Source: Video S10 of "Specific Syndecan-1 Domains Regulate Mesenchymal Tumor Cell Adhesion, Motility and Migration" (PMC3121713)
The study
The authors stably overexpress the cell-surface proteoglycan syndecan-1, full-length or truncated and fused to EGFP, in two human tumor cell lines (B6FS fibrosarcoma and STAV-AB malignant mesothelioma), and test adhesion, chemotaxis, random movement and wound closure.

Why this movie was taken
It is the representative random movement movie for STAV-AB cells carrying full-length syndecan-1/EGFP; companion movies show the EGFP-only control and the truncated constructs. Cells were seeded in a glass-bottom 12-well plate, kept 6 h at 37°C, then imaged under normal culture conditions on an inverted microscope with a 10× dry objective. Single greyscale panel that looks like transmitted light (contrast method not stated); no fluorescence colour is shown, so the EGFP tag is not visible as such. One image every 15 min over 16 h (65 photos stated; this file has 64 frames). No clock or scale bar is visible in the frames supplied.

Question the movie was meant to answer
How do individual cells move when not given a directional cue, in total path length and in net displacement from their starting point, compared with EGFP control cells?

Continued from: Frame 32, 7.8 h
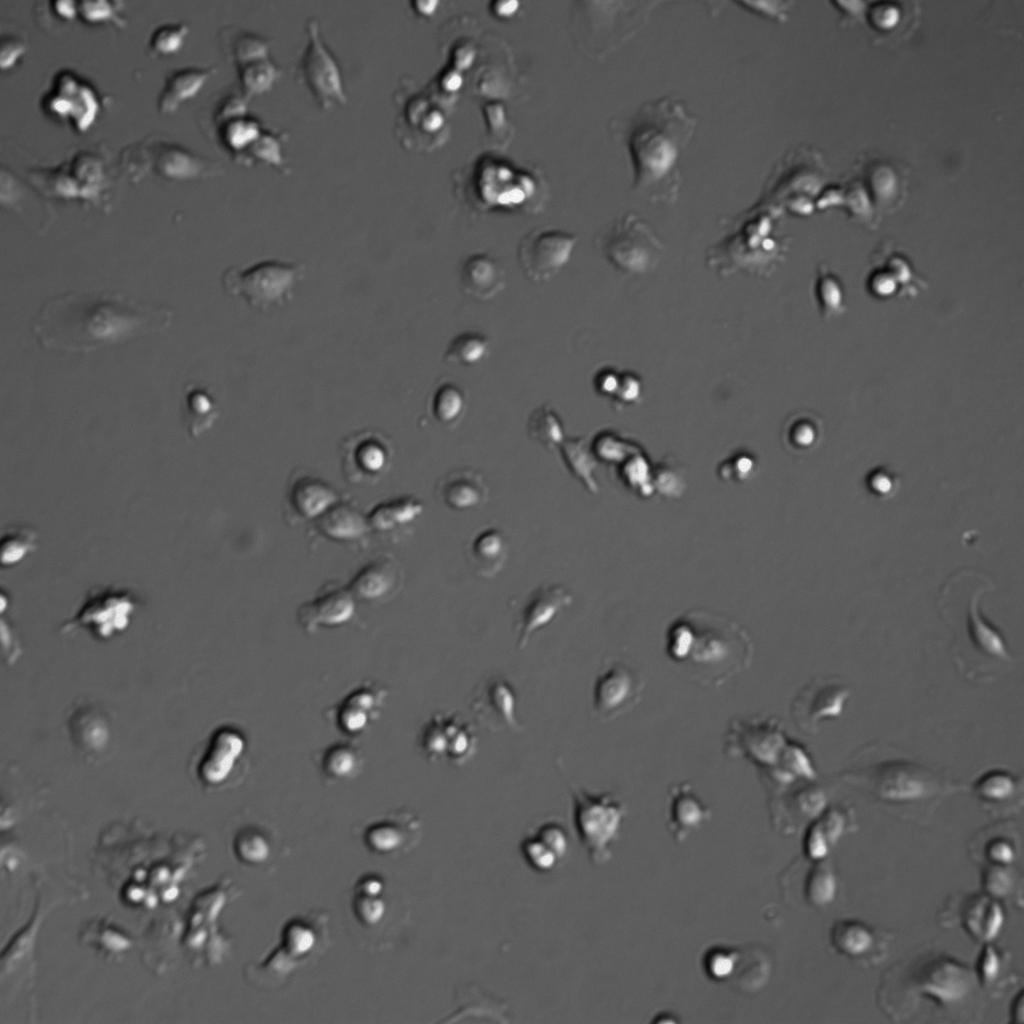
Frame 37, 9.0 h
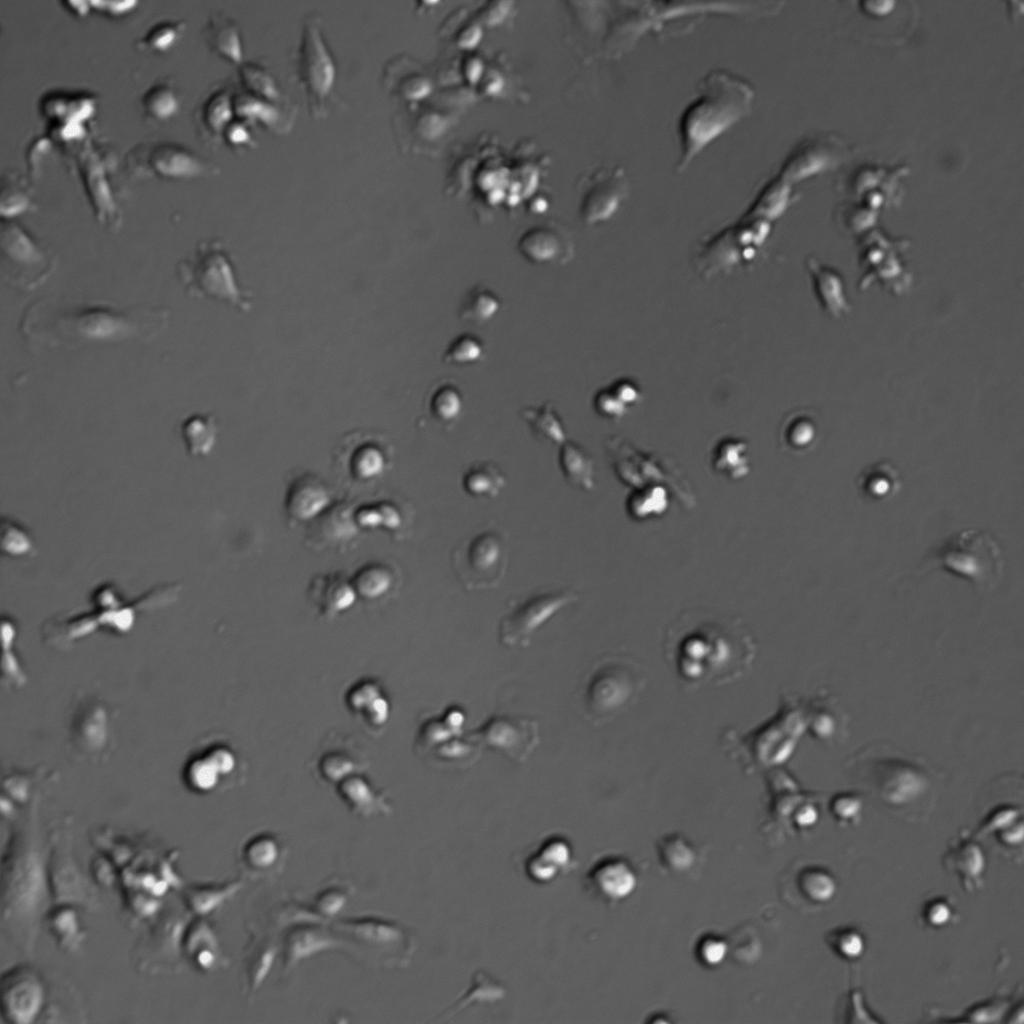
Polarity is again becoming travel. A large flat cell beside the upper-central clump first draws one side into a tail with a lamella opposite, and most of its roughly body-length advance comes as that tail shortens, leaving it compact with a short stub by 8.5 h. It then opens a new broad lamella away from the stub and moves a little further by 9.0 h, so rear shortening carried the body and protrusion followed. The upper-left crawler reverses a second time: it opens a lamella on its original front side by 8.5 h and returns about a body length, again adding path while cancelling displacement. Common drift is negligible, so this is migration.

Encounters still cancel displacement. Two solitary cells below the upper-central clump approach, touch at 8.5 h, thin to a narrow link and part by 9.0 h, ending near their starting points; this resembles contact inhibition of locomotion, though one encounter cannot establish it.

On the left, a refractile clump extends elongated cells in opposite directions while its core barely moves, probably because their traction balances. In the upper right, a bridge between two groups breaks by 8.5 h, and each regroups separately. The large tailed cell on the left remains nearly stationary.

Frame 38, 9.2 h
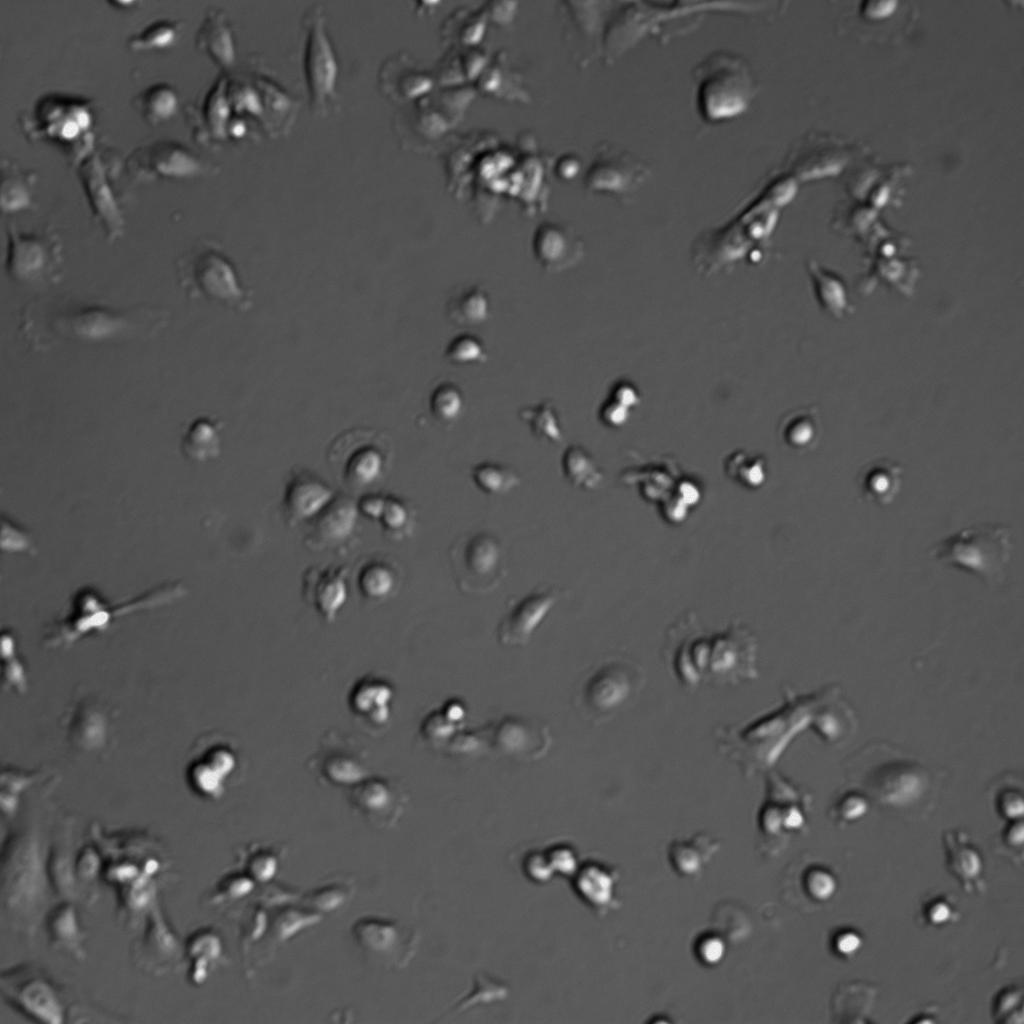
Rear release now completes the migration step in the large cell beside the upper-central clump. Its tail is gone within one frame and its body has moved forward behind the same broad lamella, probably because rear adhesions failed under actomyosin tension.

Contacts turn over just as quickly. In the lower left, the elongated cell that reached from the clump toward a solitary round cell has left the clump, shortened and settled against that neighbour, which now bears spikes. Its earlier process may have gripped the substrate or the neighbour itself. Just below, one cell of a flat group separates with its own lamella, and two touching pairs near the centre part.

The two-armed clump on the left is no longer balanced as I described: its core shifts by about a cell diameter toward one arm, which shortens while the opposite arm thins, consistent with unequal traction. Right of centre, the two refractile bodies that appeared when one round cell split at 4.8 h at last flatten beside their spread partner. Three separate spread cells now lie there, which supports division and shows that long-rounded cells can still gain substrate adhesion.

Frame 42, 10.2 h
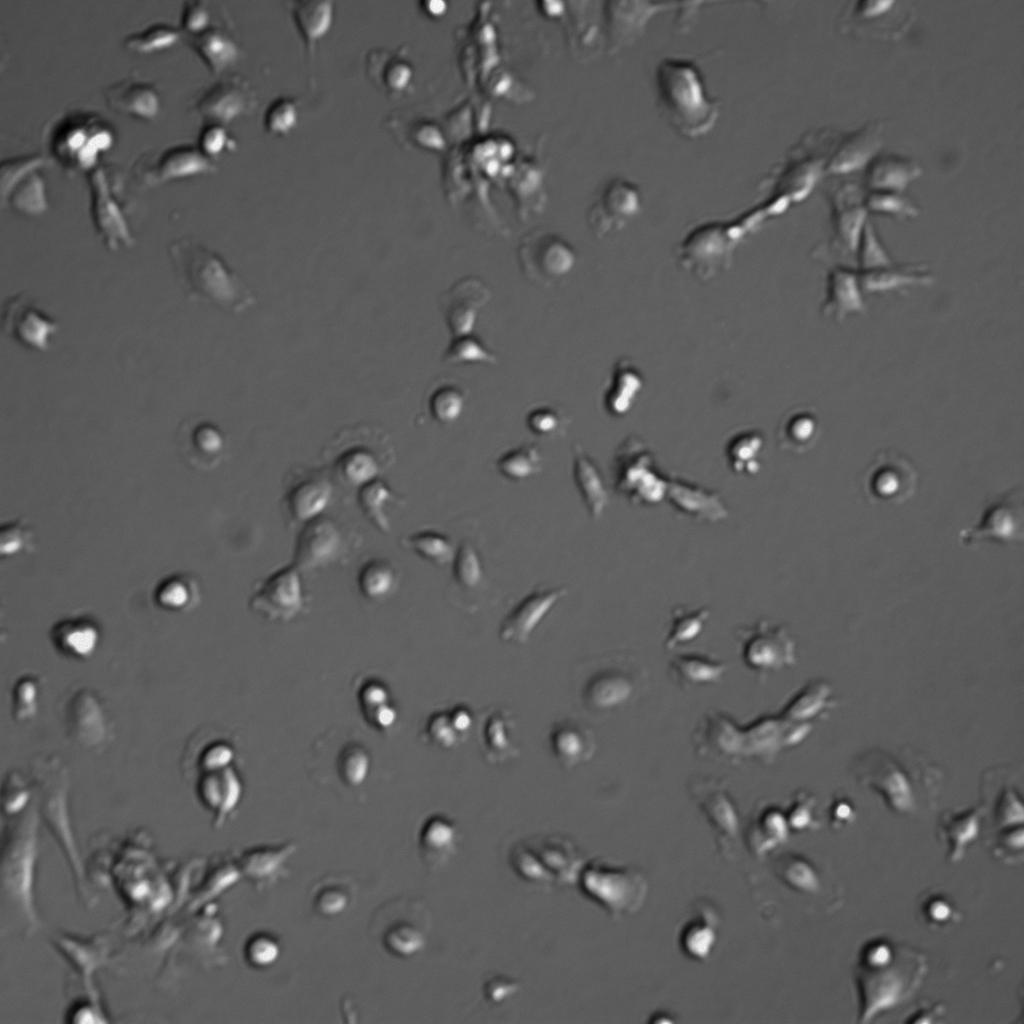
Stored tension is being released, and one of the least mobile cells finally travels. The large tailed cell on the left, which I repeatedly described as nearly stationary, shifts its body toward one end by 9.8 h, is drawn out at 10.0 h, then loses its long tail within one frame and becomes compact about a body length from its start. Rear release was therefore probably its limiting step. The two-armed clump on the left keeps its long arm until 10.0 h; by 10.2 h both arms are gone and a round cell lies apart, probably the arm cell recoiling after its adhesions failed.

In the upper right, a solitary cell joins a piled group by 9.8 h, and the group flattens into spread, elongated cells, so contact and substrate grip can increase together. The neighbouring arc stretches into a narrow string.

Below the upper-central clump, one cell of the pair that parted at 9.0 h settles against a different neighbour, a compact cell that has stayed in place, while its former partner remains alone. It opens a lamella away from the new contact but stays attached, so contact may redirect protrusion without forcing separation.

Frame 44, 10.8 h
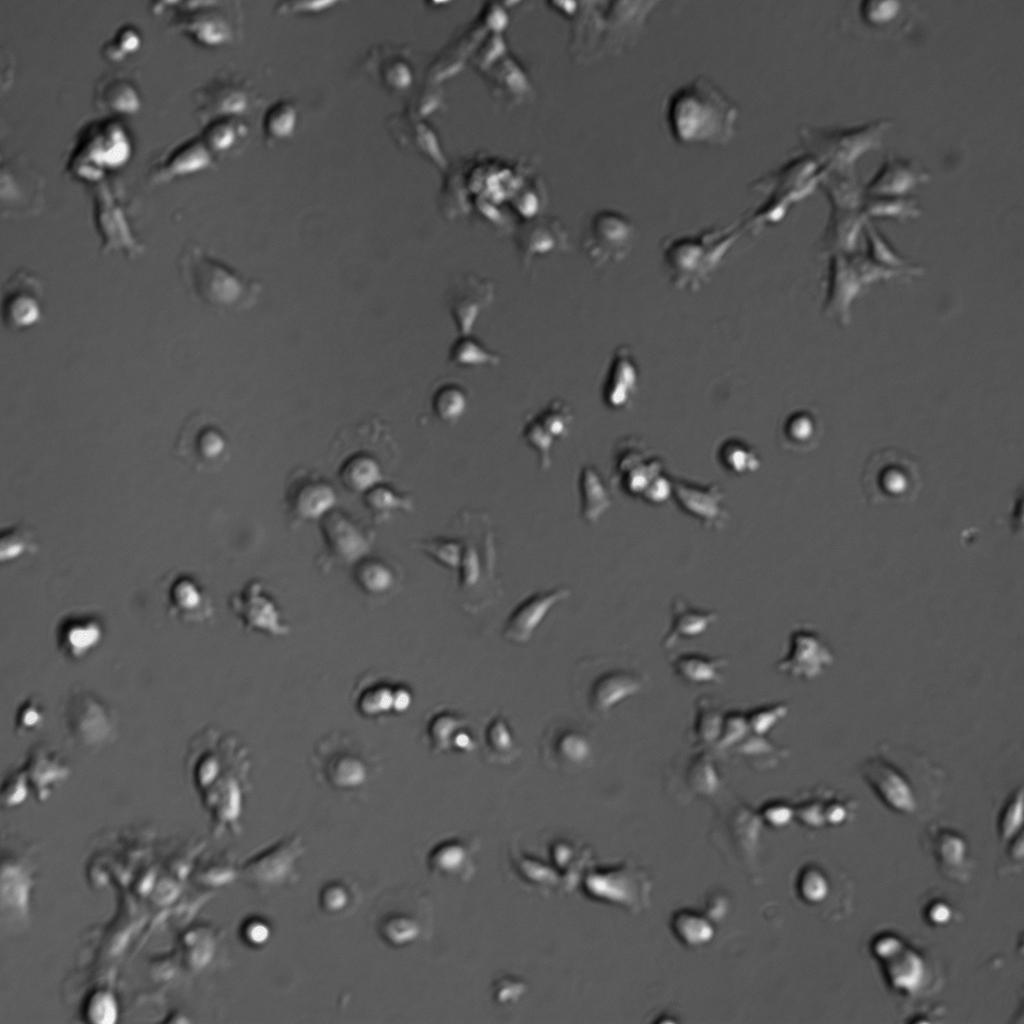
Traction is pulling contacts and rear adhesions apart in some cells, and several of them gain real displacement. In the left-central chain, the link to the lowest cell breaks by 10.5 h. That cell draws away and becomes crumpled and ruffled, while its former partner shifts the other way to meet a round neighbour, consistent with recoil followed by active movement.

At the right edge, a tailed cell lets go by 10.5 h and moves almost out of view. Its tail tip had been held at a speck of debris that lay on the substrate hours before the cell reached it; the speck stays put, so the rear detached cleanly from a sticky point and left no visible fragment. In the lower left, a long tailed cell is still stretched at 10.5 h but is short and spiky one frame later. Right of centre, a solitary spiky cell crawls steadily for about a body length, without a partner.

Other cells gain contacts: two solitary cells near the centre pair by 10.5 h, and a flat cell reaches the upper-central clump by 10.8 h. A refractile pair in the lower left spreads a shared ruffled lamella within one frame.

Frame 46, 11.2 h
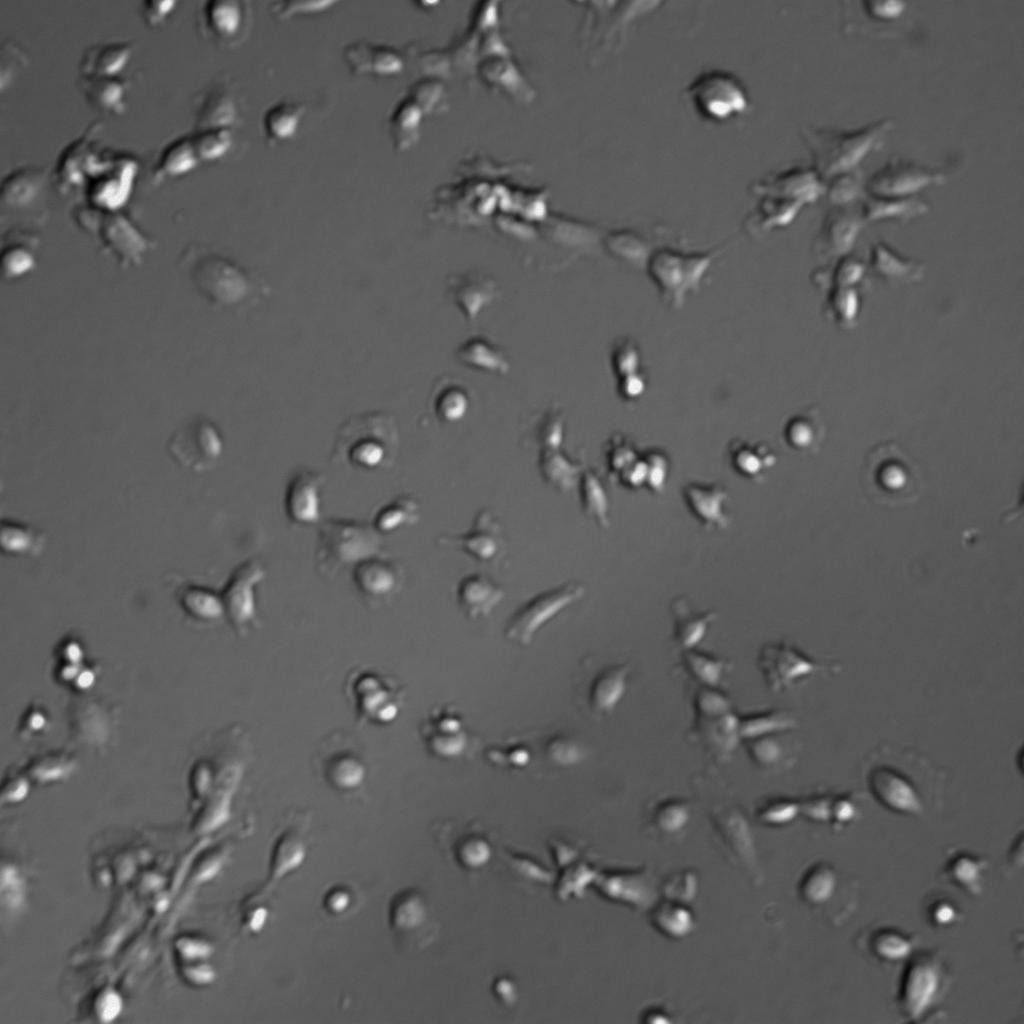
Tension in the upper-right string resolves, and the freed cell ends up in a new chain. Its end cell separates by 11.0 h, shortens and broadens, while the neighbouring round cell and the upper-central clump's flat cell stretch toward each other. By 11.2 h the three link the clump to the freed cell, which still keeps a thin thread to its old group. The clump's opposite link breaks at the same time and that neighbour compacts, so the clump may be pulled along and flattened by unequal traction.

In the lower left, a cell that had been a smooth sphere since 10.2 h is two equal touching bodies at 11.0 h, probably a division. In the lower right, a cell elongates to touch its neighbour at 11.0 h, then recoils into a ruffled ball. The crumpled left-central cell meets a solitary neighbour and both elongate, whereas a pair near the centre splits.

One solitary disc gathers its lamella on one side, an early polarity cue. The large solitary flat cell toward the upper right instead withdraws its lamella and becomes refractile, through contractile de-adhesion or entry into mitosis.

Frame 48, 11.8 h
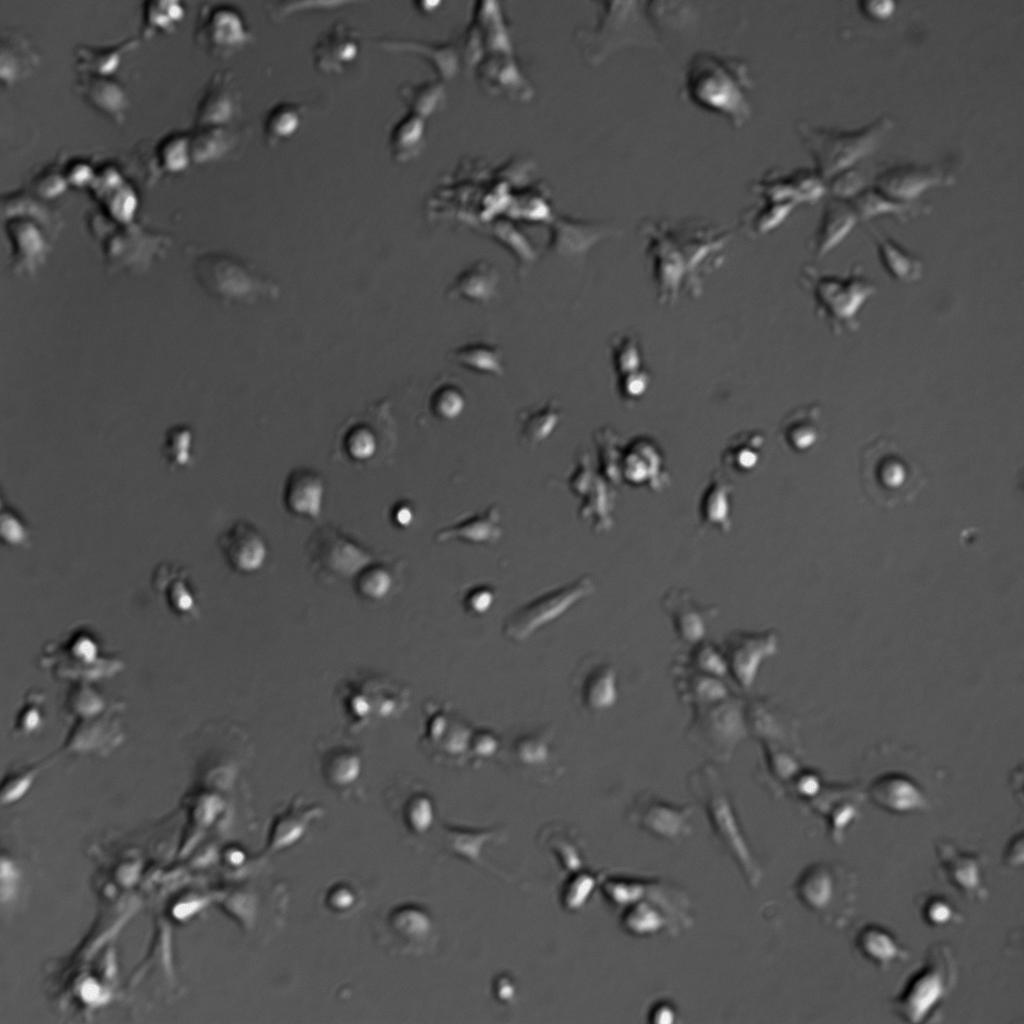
Traction is breaking some links while contact recruits cells elsewhere. The new upper chain snaps by 11.5 h: the middle cell gathers against the freed cell, and the upper-central clump's flat cell is left with a tapered process that then shortens. The rejoined pair becomes spiky all round, as if recoil had erased a single front.

Below centre, an elongated cell leaves its chain by 11.5 h and advances with a long tail pointing back, while the round cell ahead moves off in the same direction. With drift negligible, both gain displacement. In the lower right, the solitary spiky cell joins a cluster by 11.5 h, and the cluster reaches the neighbouring row by 11.8 h.

The upper-right refractile cell re-spreads as one cell, favouring contractile de-adhesion over mitosis. The disc whose lamella I read as an early polarity cue instead collapses into a small, narrow body, and the left-central pair parts again, both cells more compact.

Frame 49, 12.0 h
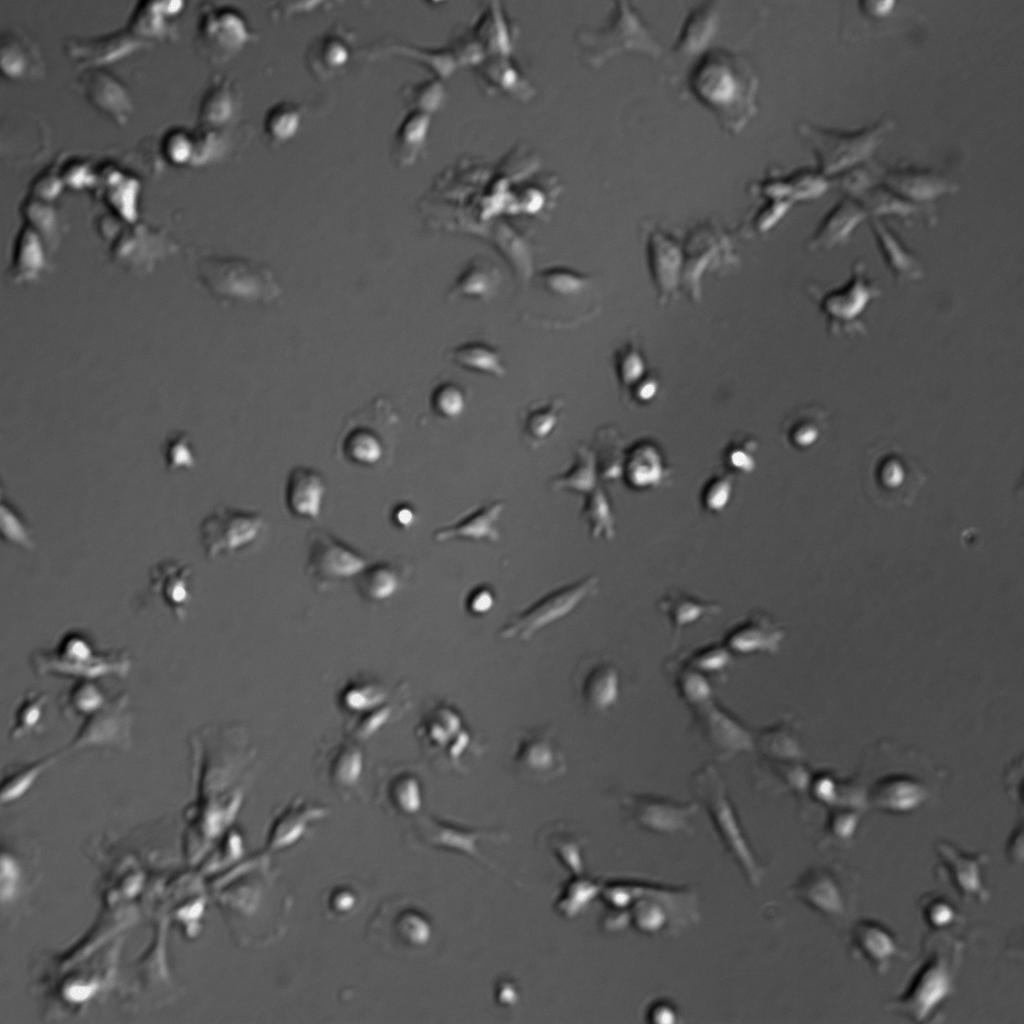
Tension is reshaping contacts into longer, thinner arrangements while one cell turns release into travel. The flat cell whose tapered process shortened after the upper chain snapped has now left the upper-central clump. It lies about a body length away with a broad, fan-shaped lamella facing away from its former neighbours, probably because losing those contacts let actin assembly concentrate on its free side.

In the lower right, the piled part of the cluster opens into a nearly single-file chain. Its end cell pulls free, leaving a thin thread pointing back, while the opposite end gains contact with an oval neighbour. The chain therefore loses and recruits members at once. A solitary cell below it withdraws its broad lamella and tapers on the opposite side, so its polarity did not persist.

Below centre, the tailed cell's front now reaches the round cell ahead, although that cell has moved further on. Near the centre, a spiky piled group flattens into star-shaped cells, consistent with renewed substrate grip.

